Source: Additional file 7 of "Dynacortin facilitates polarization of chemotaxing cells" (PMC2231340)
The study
The authors ask what dynacortin, a protein that cross-links actin filaments and lies in the cell cortex, does when Dictyostelium discoideum cells chemotax. They compare control cells with cells depleted of dynacortin, and also study the protein's effect on actin in vivo and in vitro.

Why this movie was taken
It is part of the needle chemotaxis assay. The cells are the Ax3(Rep orf+) strain carrying a dynacortin hairpin plasmid (dynhp), which lowers dynacortin to undetectable levels; a companion movie shows Ax3 cells with the empty vector. Cells were starved and pulsed with cAMP beforehand so that they respond to it. The needle entering from the left releases 1 µM cAMP. Single panel, differential interference contrast, 40× objective, no fluorescent marker. Frames are 5 s apart according to the caption; the methods give 20 min recordings, which does not match the 345 frames in the file, so total time is uncertain. No clock or scale bar is visible in the first and last frames.

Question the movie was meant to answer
What shapes do cells lacking dynacortin take, and how do they move, when cAMP is released from a needle?

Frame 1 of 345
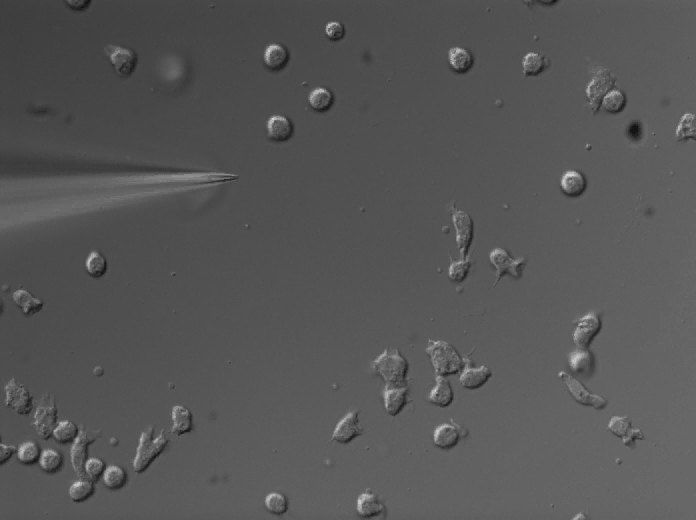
These are starved Dictyostelium amoebae, which survive hunger by crawling together, using cAMP as the attractant. Surface receptors coupled to G proteins sense a cAMP gradient. In work on wild-type cells, the side facing the source assembles branched actin into pseudopods, while myosin II contracts the rear and restrains the flanks. The cortex, a cross-linked actin layer under the membrane, must be stiff enough to hold that polarity yet soft enough to let a front push out. Dynacortin is one of its cross-linkers and is depleted here, so the needle's cAMP tests whether cells can still form one stable front and travel up the gradient.

The population starts out mixed. Many cells, including most of those nearest the tip, are round with little visible protrusion, so they are probably unpolarized or weakly attached. Others are spread and active: several below the needle carry broad, ragged fronts with thin spikes, some on the side toward the tip, and a few are elongated or touch end to end, as in early streaming. Other cells extend forked projections away from the needle, so orientation is not uniform. One frame cannot show whether the fronts answer cAMP or predate it, nor, without the control, which shapes reflect dynacortin loss.

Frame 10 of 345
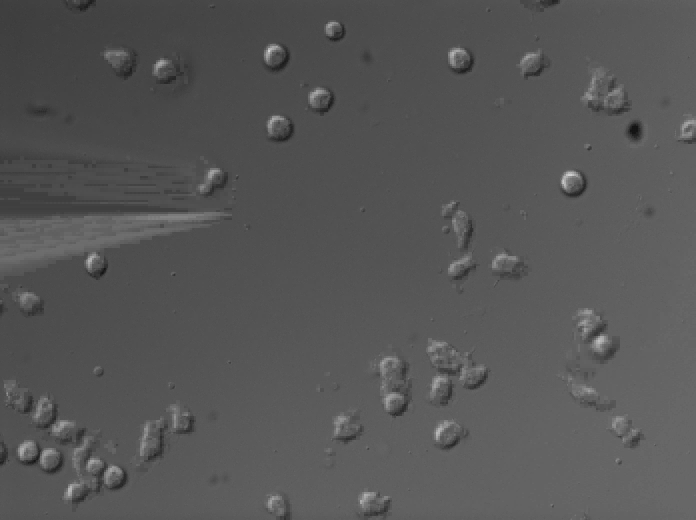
Over these roughly 45 s, by the caption's interval, the adherent amoebae remodel their cortex in place but do not yet travel up the gradient. The forked cell among the mid-field group draws in its arms and becomes a compact block, while the tapered and forked cells below the needle become blockier too. Such shortening fits the "cringe" known from other Dictyostelium work, a brief rounding after a sudden cAMP rise before new pseudopods form. Ordinary turnover of protrusions is an equally open explanation, since the onset of release is unknown. Compression blurs the fine spikes, so only whole-outline changes are reliable.

Near the upper edge, a round cell touching a spread one becomes irregular, probably as it spreads. Most isolated round cells, including those near the tip, stay round and still. Two newly focused bodies, one a two-lobed form beside the needle, probably settled from suspension rather than crawled there. The needle itself shifts by more than a cell diameter, so the gradient's centre moves too.

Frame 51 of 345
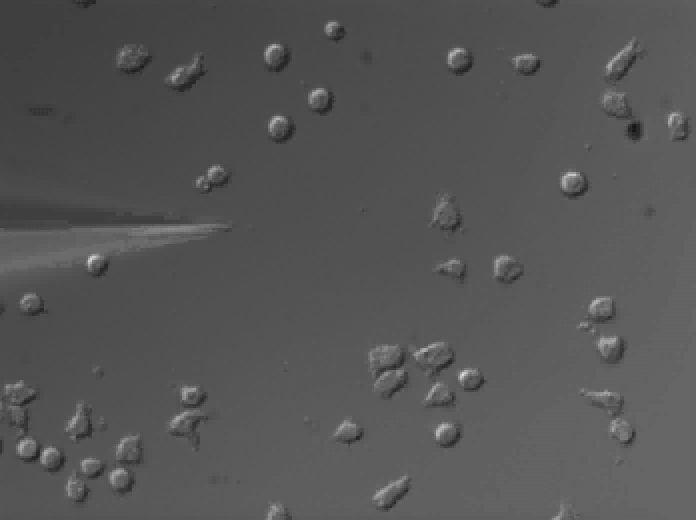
The adherent amoebae now rebuild protrusions and crawl, but loosely coordinated with one another. Over roughly 3.5 min by the caption's interval, the pair below the needle shifts a little over one cell diameter toward the tip, and a cell beneath it works free of its cluster. By contrast, the upper-right group separates into a compact cell and one elongated away from the needle, and a cell at the lower edge stretches without pointing at the source. In mid-field, one small cell pushes a thin process toward the tip while its neighbour rounds up.

Because cells extend and retract out of step, ordinary protrusion turnover now seems likelier than a shared cringe. Actin assembly at the membrane is clearly active; fronts probably form but are replaced before one dominates. The pair's pace, about a third of a diameter per minute, is typical of moving cells in the same-strain empty-vector movie, so slow crawling is not the obvious defect here; unsteady direction is the more visible feature. Most round cells stay inert, even beside the tip.

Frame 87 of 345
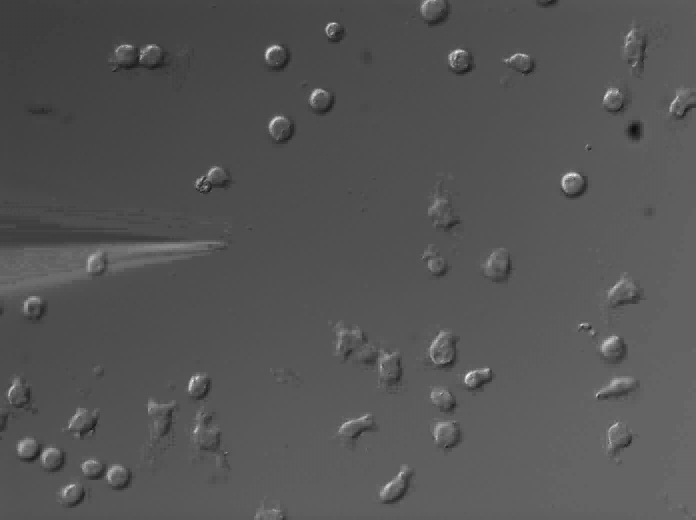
Two of the adherent amoebae now polarize and crawl toward the cAMP, while the population as a whole still does not. Over about 3 min by the caption's interval, the left-hand cell of the central cluster pulls away and advances a little over a cell diameter toward the tip behind a broad, ragged front, with a neighbour following close behind. Below the needle, a cell flattens, then moves diagonally toward the tip with a wide front and narrow rear. Front actin assembly and rear retraction can therefore be coupled without detectable dynacortin, at least briefly.

Elsewhere the axis is still misaligned: a cell beside that one shifts away, and one near the right edge stretches and drifts away. In mid-field, the small cell's body shifts toward its thin process, becoming compact, so that extension gave a small net step. The upper-left pair converges, then rounds up in contact, probably losing protrusive activity. Unequal cAMP responsiveness, weak adhesion or a shifting gradient could also explain this spread.

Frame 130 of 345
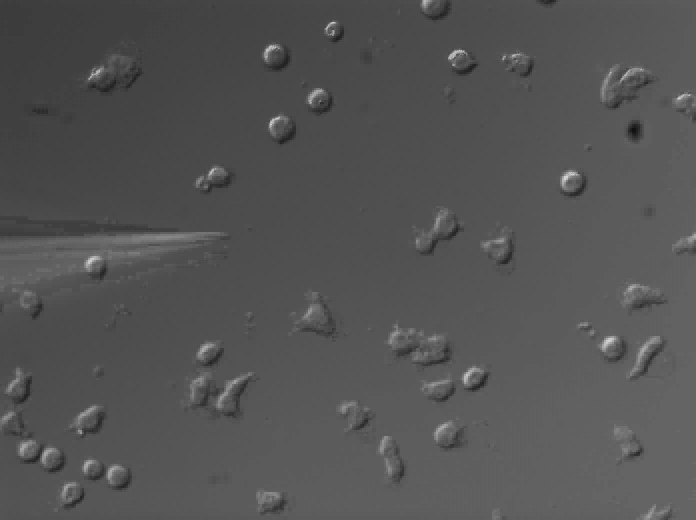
The adherent amoebae still make headway up the cAMP gradient, but contacts between cells increasingly redirect them. Over about 3.6 min by the caption's interval, the leading central cell advances roughly one and a half diameters toward the tip, keeping a broad, ragged outline rather than a slim one. Its follower turns away and joins a neighbour instead. Below the needle, two spread cells converge, then partly separate, one stretching a narrow arm, while the compact cell above them moves about a diameter tipward. In mid-field, the small cell joins its neighbour.

In other work, starved cells secrete cAMP and adhere as they stream, so local signals probably compete with the needle; chance collision remains possible.

Not all round cells are incapable of responding: one at upper right elongates against its neighbour, and one below the needle shaft begins flattening. The upper-left pair spreads again, so its rounding was temporary. Most round cells nearest the tip stay inert.

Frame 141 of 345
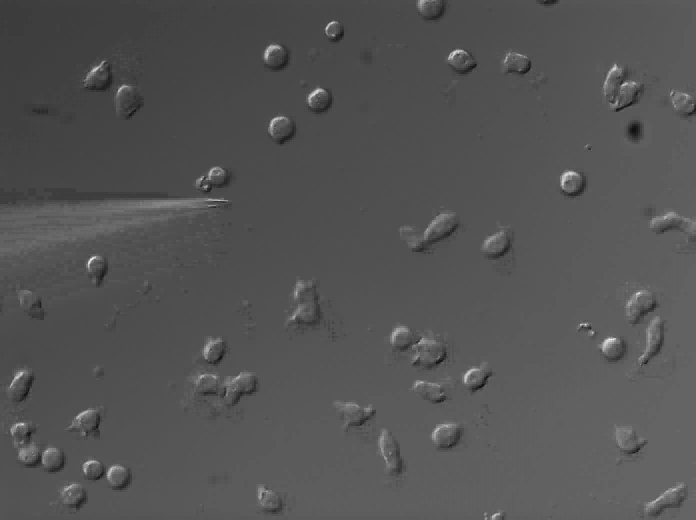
Protrusions keep turning over in the adherent amoebae, and a few convert them into travel toward the cAMP. In about 55 s by the caption's interval, the leading central cell changes from a broad triangle to a taller form and its body shifts roughly half a diameter tipward, so its front persists while its flanks draw in. The upper-left pair separates, and one partner moves about a diameter, broadly toward the needle. In mid-field, the joined small cell flattens a process on the tipward side.

Protrusion alone does not mean guidance. The round cell beneath the shaft slowly grows a small knob on the side away from the needle; it may be a bleb or an early pseudopod, and DIC cannot tell which. Meanwhile the left cell of the central pair rounds up, and the narrow arm below the needle shortens and broadens. Such local losses again fit unsynchronized cortical remodelling, with contraction or weakened adhesion probably contributing. The drifting tip also keeps changing the gradient, so misdirection cannot be pinned on missing dynacortin.

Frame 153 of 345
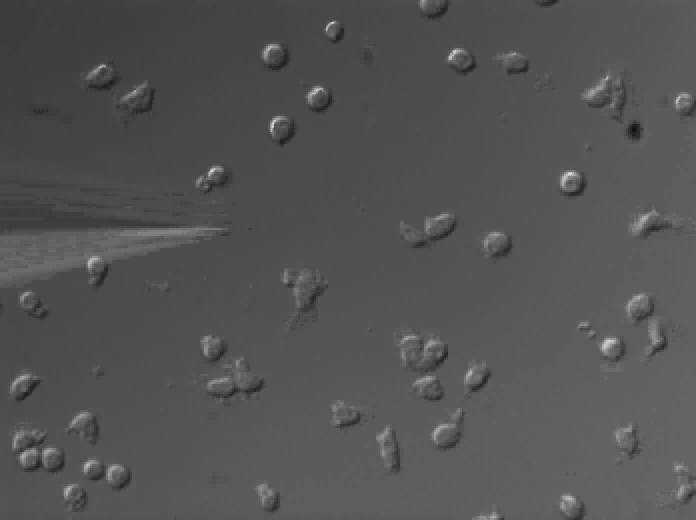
The leading central cell now shows its clearest front-to-rear polarity so far. Over about 1 min by the caption's interval, it narrows into a tapered tail, then spreads a broad, lobed front on the tipward side while its body shifts less than one diameter. The rear probably contracts as actin assembly widens the front; the slimming noted earlier was therefore temporary. Near the right edge, another cell advances about a diameter toward the needle, trailing a thin tail, so distant cells can also align.

Below the needle, a joined pair sends up a new tipward protrusion late in the interval. The needle drops closer at about the same time, so a steeper local gradient could contribute, but spontaneous protrusion fits equally. A cell farther right extends a narrow process not aimed at the tip.

The left central cell re-spreads against its neighbour, showing its rounding was reversible, while several cells elsewhere round up. The knob beneath the shaft persists without visible travel, making a brief bleb less likely.

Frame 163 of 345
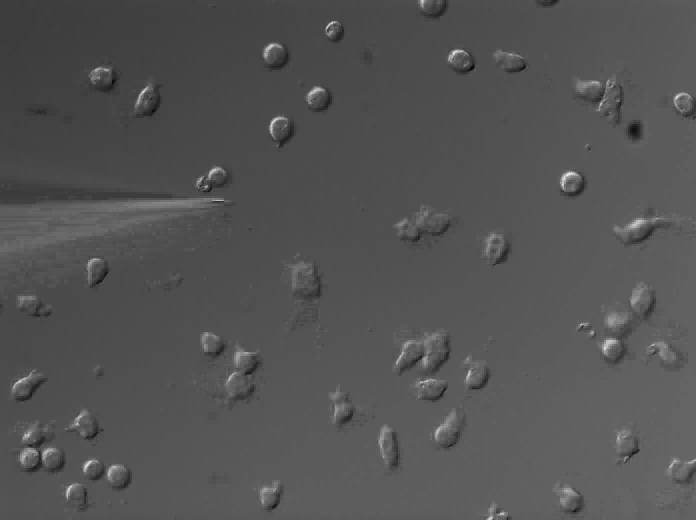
The joined pair below the needle now turns its tipward protrusion into movement, changing from side by side to roughly head to tail. Over about 50 s by the caption's interval, the leading cell shifts up to one diameter toward the tip while its partner swings in behind. Local cAMP relay or cell adhesion could align them, but passive drag fits too. The lead cell keeps advancing as the needle moves away, so a steeper gradient is not needed to sustain that front.

The leading central cell advances only slightly, losing its lobed front and becoming blocky, with its tail trace left behind, so its polarity was brief. The cell near the right edge holds its axis better, advancing with its tail trailing.

In mid-field, the joined pair flattens into several lobes and the neighbouring round cell becomes oval, another sign that some round cells can respond. Beneath the shaft, the knob broadens into a tapered end without net travel, favouring slow cortical remodelling. A blurred cell among the right-hand group probably drifted in.

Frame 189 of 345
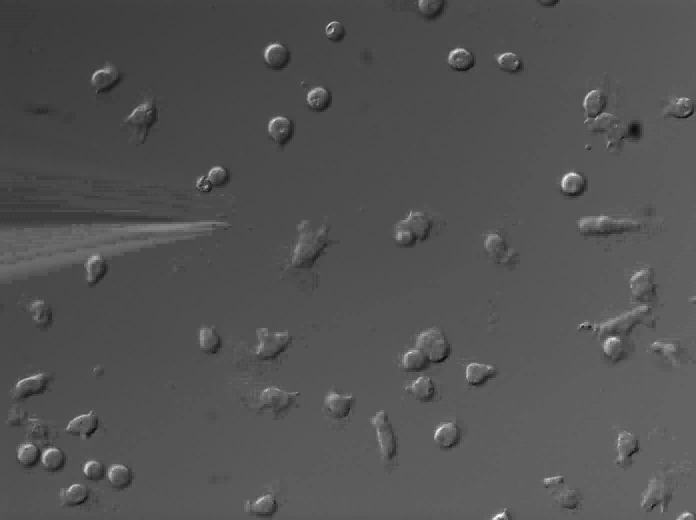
Two amoebae carry their polarity into real travel, but only one keeps its axis roughly toward the cAMP. Over about 2.2 min by the caption's interval, the right-edge cell becomes a slim rod and advances a little over a diameter; its front bends aside midway, then realigns. Cells without detectable dynacortin can therefore become elongated and recover from misdirection.

The leading central cell advances about a diameter and elongates, then veers, its long axis pointing past the needle. Probably its front is self-sustaining but weakly steered, though the needle drops late and changes the direction of the source.

The pair below the needle loses its head-to-tail order early, both cells spreading and shifting sideways, so that arrangement was not stable streaming. In mid-field, the lobed pair contracts, and several cells farther below round up, while those near the tip stay inert. The blurred cell in the right-hand group sharpens and stretches tipward, probably by attaching to the substrate.

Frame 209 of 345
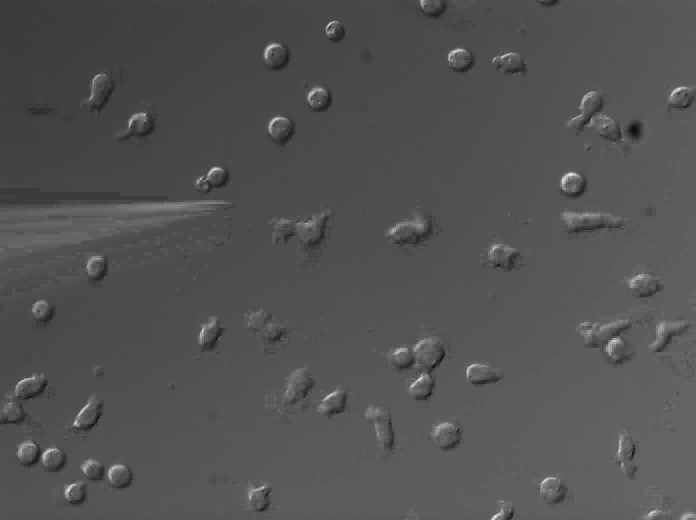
The leading central cell now corrects its heading by remaking its front. Over about 1.7 min by the caption's interval, it first spreads two opposing arms into a T; the tipward arm then widens into a ragged lobe reaching roughly a diameter toward the needle, while the other persists and the body barely gains ground. Probably competing actin-rich fronts share the cell's resources and cAMP biases which grows. The needle rises only after that arm has formed, so this last move cannot have triggered it.

The mid-field pair flattens and stretches along the source axis, and the right-edge rod advances less than a diameter with a broadened front, so it keeps its polarity. Below the needle, one cell of the pair sends thin lobes tipward while the other shifts sideways, so they act independently.

Beneath the shaft, the tapered end withdraws and the cell rounds up, so that long-lived protrusion never became a working front. A nearby cell and one at lower right also round up.

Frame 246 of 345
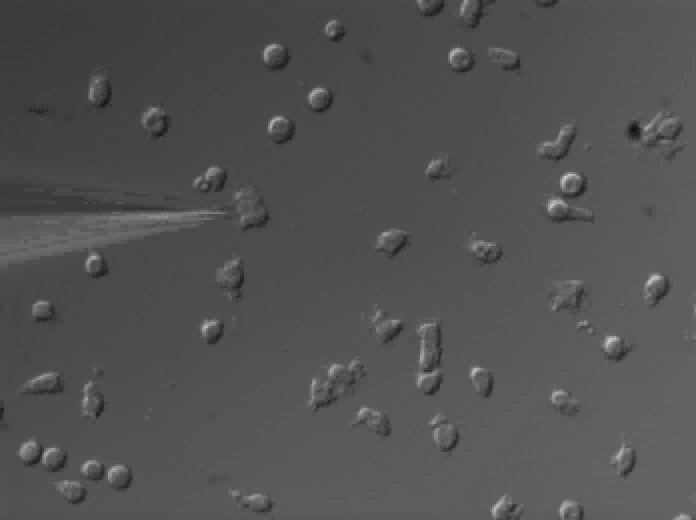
The leading central cell now completes its climb to the cAMP source. Over about 3.1 min by the caption's interval, its body flows into the tipward lobe and its competing arm disappears. Most of its roughly two-diameter advance takes about 2 min, then it stays spread and ragged at the tip, where the gradient probably no longer gives one clear direction. That run, about a diameter per minute, is as fast as any two-minute run measured in the same-strain empty-vector movie, so dynacortin is not needed for a short, fast advance.

Below the needle, another cell extends a narrow tipward process whose end swells as the body empties into it, gaining about two diameters. Rear contraction probably drives this transfer.

Elsewhere guidance varies. The mid-field pair separates, one cell drifting modestly tipward while the other crawls away. A spread right-hand cell leaves its round neighbour and advances, whereas the right-edge rod gathers into a round body with a thin tail. In the lower central cluster, round cells spread or elongate, one off-axis; those above the tip remain inert.

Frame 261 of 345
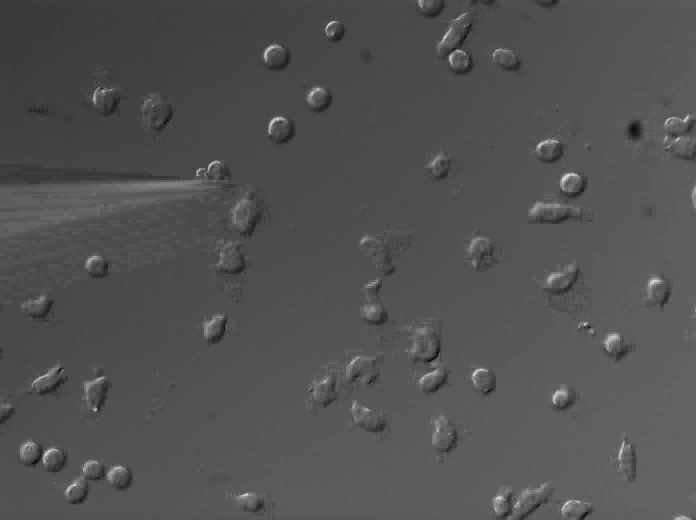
The two leading amoebae now hold near the cAMP source instead of chasing it. Over about 75 s by the caption's interval, the needle drops, then rises past the cell at the tip, which draws in its ragged edge and hardly moves. This close in, receptors may be near saturation, or the source may shift faster than the cortex can repolarize. The cell below it gains less than a diameter, leaving its tail trace behind.

In mid-field, one cell spreads a broad, thin sheet. The cell below it first reaches sideways to a rod-shaped neighbour, then drops that contact and sends a narrow process up toward the first cell. Its new heading points more at that cell than at the needle, so relayed cAMP may be steering it, though chance turnover remains possible.

The right-edge cell stretches tipward into a rod again, so its rounding was temporary. Left of the tip, some rounded cells flatten or lobe, while the forked right-hand cell rounds up and the round cells above the tip stay inert.

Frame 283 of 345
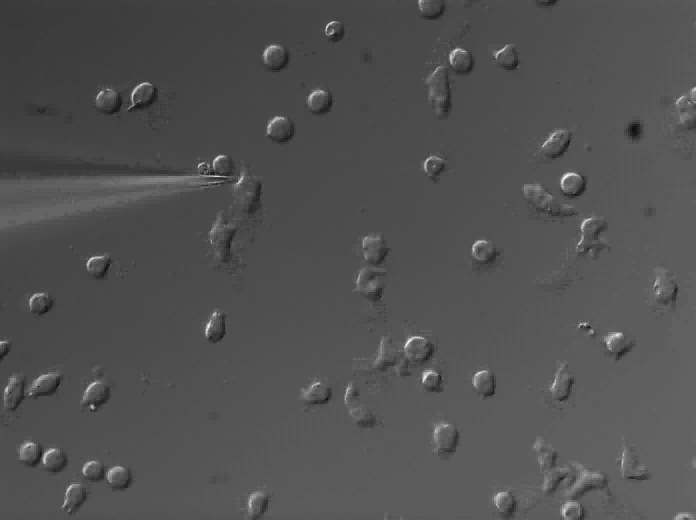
The leading amoebae regain movement toward the cAMP source while the needle stays nearly still. Over about 1.8 min by the caption's interval, the cell at the tip first holds, then shifts less than a diameter and extends a narrow process to the needle's mouth. The cell below sends up a lobe and narrows as its body follows. Their earlier pause was therefore temporary. A steadier source may have helped, and so may the mouth's higher position, which leaves both cells a gradient to climb; receptor saturation is not measured here.

In mid-field, the lower cell empties into its narrow process and comes up directly behind its neighbour, which withdraws its sheet without advancing. This fits local cAMP relay, but contact or the needle, which lies broadly the same way, could also guide it. A spread right-hand cell elongates and travels about two diameters mostly across the gradient, ending slightly farther from the needle and near the rod's tail, perhaps drawn by cAMP released there.

Near the top, an elongated cell leaves its round neighbour and crawls partly sourceward. The upper-left pair rounds up again, one keeping a thin process, while lower-right cells branch widely, so cortical states remain unsynchronized.

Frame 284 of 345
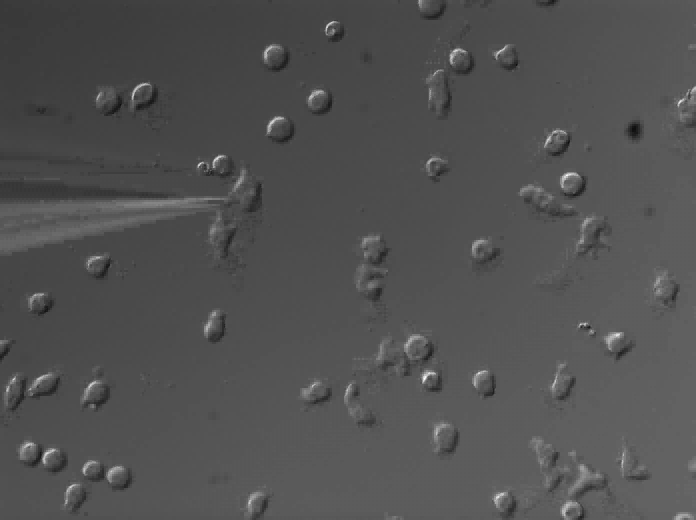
The amoebae have almost no time to respond here: over one frame, about 5 s by the caption's interval, the cAMP source moves but the cells barely do. The needle drops by roughly a cell diameter, so its mouth now lies between the two leading cells. The upper one keeps its narrow process pointing to where the mouth had been, and the lower one keeps its tipward lobe, now almost touching the needle.

In other work, cAMP receptors signal within seconds, but building a new front usually takes longer, so these shapes probably still reflect the earlier gradient. The move sets up a useful test: the upper cell must turn back or grow a new front on its flank, while the lower cell need only continue.

The thin process on one of the upper-left pair shortens to a stub, perhaps by retraction, though compression makes such fine detail uncertain. Most round cells stay unchanged.

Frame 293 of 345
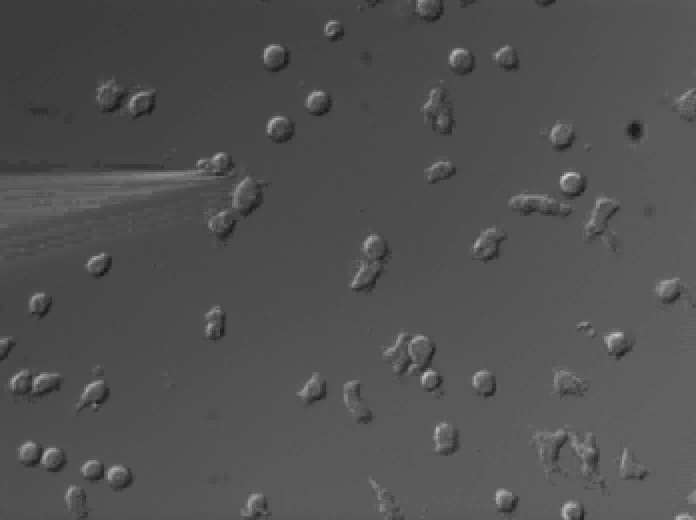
Both leading amoebae shorten after the cAMP source shifts rather than repolarizing cleanly. Over about 45 s by the caption's interval, the upper cell withdraws the process aimed at the needle's former position. Its lower side briefly tapers toward the mouth, then it becomes a compact oval with almost no net movement. The needle stays low for only about 25 s and then climbs most of the way back, so neither cell had long to build a new front. The lower cell, which needed only to continue, draws in its rear and nudges up against the upper one but gains little ground. Old fronts can thus be dismantled within tens of seconds, probably by actin disassembly and cortical contraction. Near-saturated receptors, contact with each other or the passing needle, or ordinary turnover could explain the lack of a lasting new front.

Farther away, the top cell crawls less than a diameter broadly sourceward, and the right-edge rod creeps tipward. The cell near its tail slims and shifts modestly, leaving a thin tail. In mid-field, the front cell rounds while its follower elongates against it. At lower right, cells spread ragged edges, and one upper-left partner re-spreads.

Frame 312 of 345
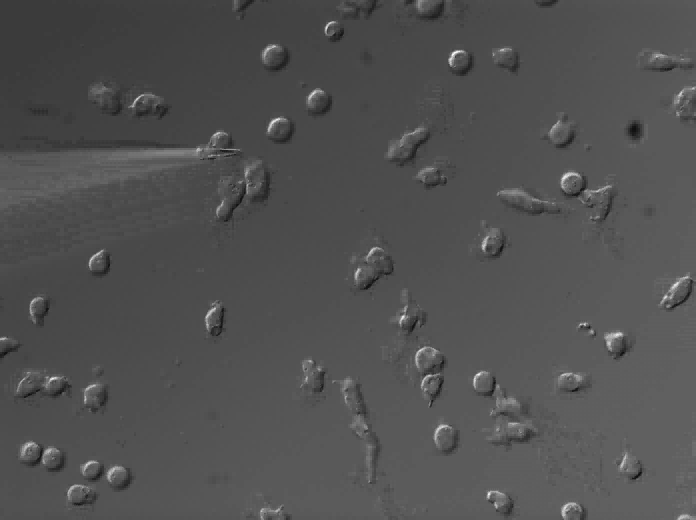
Several distant amoebae now convert protrusion into sustained travel, broadly toward the cAMP source. Over about 95 s by the caption's interval, the branched lower-right pair moves roughly two to three diameters, ending beside a round cell. The top cell narrows and gains over one diameter, while a ragged cell leaves the lower central cluster behind a thin process.

The clearest streaming-like behaviour comes from a lower-edge cell. It stretches into a long, thin form, meets the tail of the rod ahead, then draws in its rear. Rear contraction probably follows front extension here; relayed cAMP or adhesion could align the two, but a shared path toward the needle fits too. By contrast, the mid-field pair becomes side by side, so its head-to-tail order was temporary.

Near the tip, the lower leading cell first forks, then keeps the arm touching its neighbour and lengthens toward it. Its earlier failure to build a new front was therefore brief. Contact, the slowly rising needle or both could have chosen that arm.

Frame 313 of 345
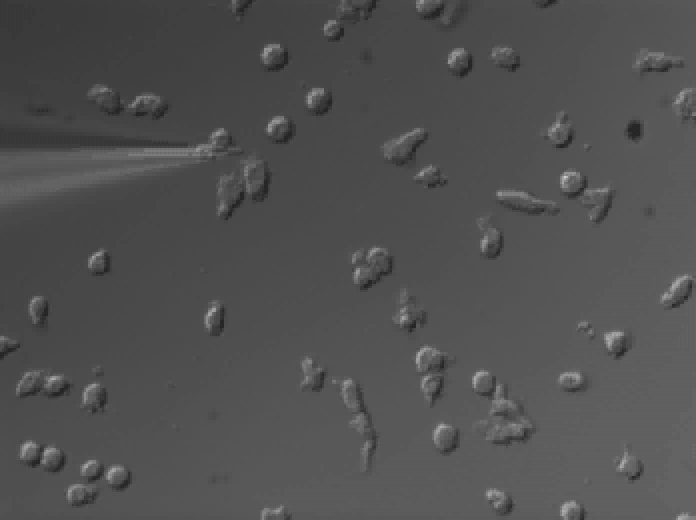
The amoebae keep their existing shapes and contacts over this single frame, about 5 s by the caption's interval, and none visibly changes heading. The cAMP needle's mouth also stays nearly still, so this is not a new test of steering. The image becomes coarser through compression, so ragged edges and small lobes that seem to appear or vanish cannot be read as actin remodelling.

The most credible change is in the streaming-like lower-edge cell, whose trailing end draws in by a fraction of a cell diameter while it stays in contact with the cell ahead. This continues the rear retraction already under way, probably through myosin II contraction and loosening adhesion. The lower leading cell looks less waisted beside its neighbour, perhaps as its body fills the arm it kept, but that needs later frames to confirm. The round cells above the tip remain inert.

